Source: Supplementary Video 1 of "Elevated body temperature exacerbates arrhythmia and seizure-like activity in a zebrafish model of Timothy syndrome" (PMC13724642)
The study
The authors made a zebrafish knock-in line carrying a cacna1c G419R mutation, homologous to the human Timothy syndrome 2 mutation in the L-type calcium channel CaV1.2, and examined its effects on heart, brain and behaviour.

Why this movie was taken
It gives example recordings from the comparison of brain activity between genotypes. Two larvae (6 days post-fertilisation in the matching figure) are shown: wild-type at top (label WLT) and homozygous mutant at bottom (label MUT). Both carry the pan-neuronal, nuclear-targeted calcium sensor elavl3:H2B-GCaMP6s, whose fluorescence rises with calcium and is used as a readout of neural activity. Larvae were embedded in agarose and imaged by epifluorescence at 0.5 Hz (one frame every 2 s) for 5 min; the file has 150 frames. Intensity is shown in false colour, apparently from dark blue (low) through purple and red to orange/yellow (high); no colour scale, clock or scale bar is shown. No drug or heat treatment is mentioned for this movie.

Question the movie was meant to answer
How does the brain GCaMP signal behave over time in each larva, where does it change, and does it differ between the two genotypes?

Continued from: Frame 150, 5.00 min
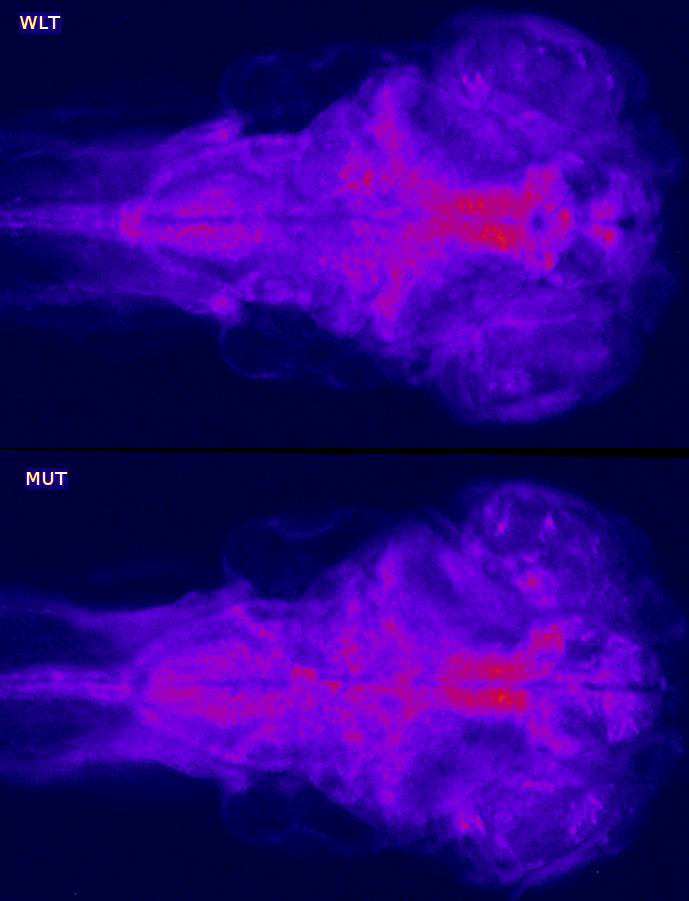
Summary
Firing neurons admit calcium through voltage-gated channels, including CaV1.2. Some reaches the nucleus, where H2B-GCaMP6s reports it over seconds, so the movie shows population bursts and sustained activity rather than single spikes.

The mutant's brain entered five active periods, several of them made of more than one volley. The first burst began in the forebrain at about 0.30–0.34 min, then within seconds raised hindbrain signal by about half and engaged the spinal cord, cerebellar-side and midline groups. It had largely drained by 0.67 min. A second, at 1.01 min, engaged similar populations. The third had a forebrain-weighted volley at 1.41 min and a hindbrain-weighted one at 1.64 min, with a small sequel at 1.95 min. The fourth, from 2.58 min, began in hindbrain, cord and midline groups with the forebrain lagging, and a further volley came at 3.05–3.09 min. The fifth, at 4.26–4.36 min, was weak in the hindbrain but clear in midline and forebrain. The mutant's eyes shifted with nearly all of these volleys. Irregular gaps and varying membership suggest loosely coupled circuits rather than one pacemaker.

The wild-type's neurons stayed steadier but not silent. One event at 0.91 min spread through cord, hindbrain, cerebellar-side and midline groups, by about 5–15%. Smaller events, often stronger on one side, followed at 2.42, 2.95, 3.42, 3.69, 4.06 and 4.90 min. Signal also sagged slowly in both larvae, more in the mutant.

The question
The movie answers partly. The mutant's signal rises and falls across forebrain, midline, cerebellar-side, hindbrain and cord populations, clearest at 0.37–0.44, 1.01, 1.41–1.68, 2.58–2.75 and 4.26–4.36 min. The wild-type uses many of the same regions, as at 0.91 and 2.42 min, but with smaller gains and little forebrain involvement. So these two larvae differ in the size and reach of their events, rather than in whether coordinated events occur. Their difference in overall brightness is less informative: it is clear at 0.00 min but gone by 5.00 min, and sensor expression or focal depth could contribute. With one larva per genotype, the movie cannot attribute the difference to G419R or show how altered CaV1.2 would cause it.

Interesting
First, the mutant's hindbrain volleys become rarer and smaller, from about 50% at 0.40 min to about 7% at 4.26 min. The excitation light or mounting may have aroused the mutant, which then settled. The shrinking relative gains are not easily explained by bleaching, but the falling baseline may be: tissue beside the mutant's spinal cord lost about half its signal, against an eighth in the wild-type. Confidence is low. Longer recordings after dark adaptation, with a calcium-insensitive nuclear reference, would test this.

Second, both mutant eyes shift as the first burst builds (0.37–0.44 min), and at least one shifts at 1.01, 1.64, 2.58, 3.05 and 4.26 min, whereas the wild-type's eyes barely move even at 0.91 min. The mutant's volleys may be motor events such as attempted swims, or seizure-like discharges that drive the muscles. Neurons in other larvae's hindbrains can rise seconds before spontaneous eye movements (PMC8260785). Confidence in the coincidence is high, in either cause low. Recording motor nerves and field potentials during imaging would separate them.

Third, the wild-type's cerebellar-side activity favours one side at 0.91 and 3.69 min and the other at 2.42 and 3.42 min, but at 4.06 min it is shared. This could reflect an anterior hindbrain turning circuit, which in other larvae alternates with a period of about 20 s (PMC5608914). Confidence is low; longer recordings with fictive swimming would show whether the sides alternate and predict turns.

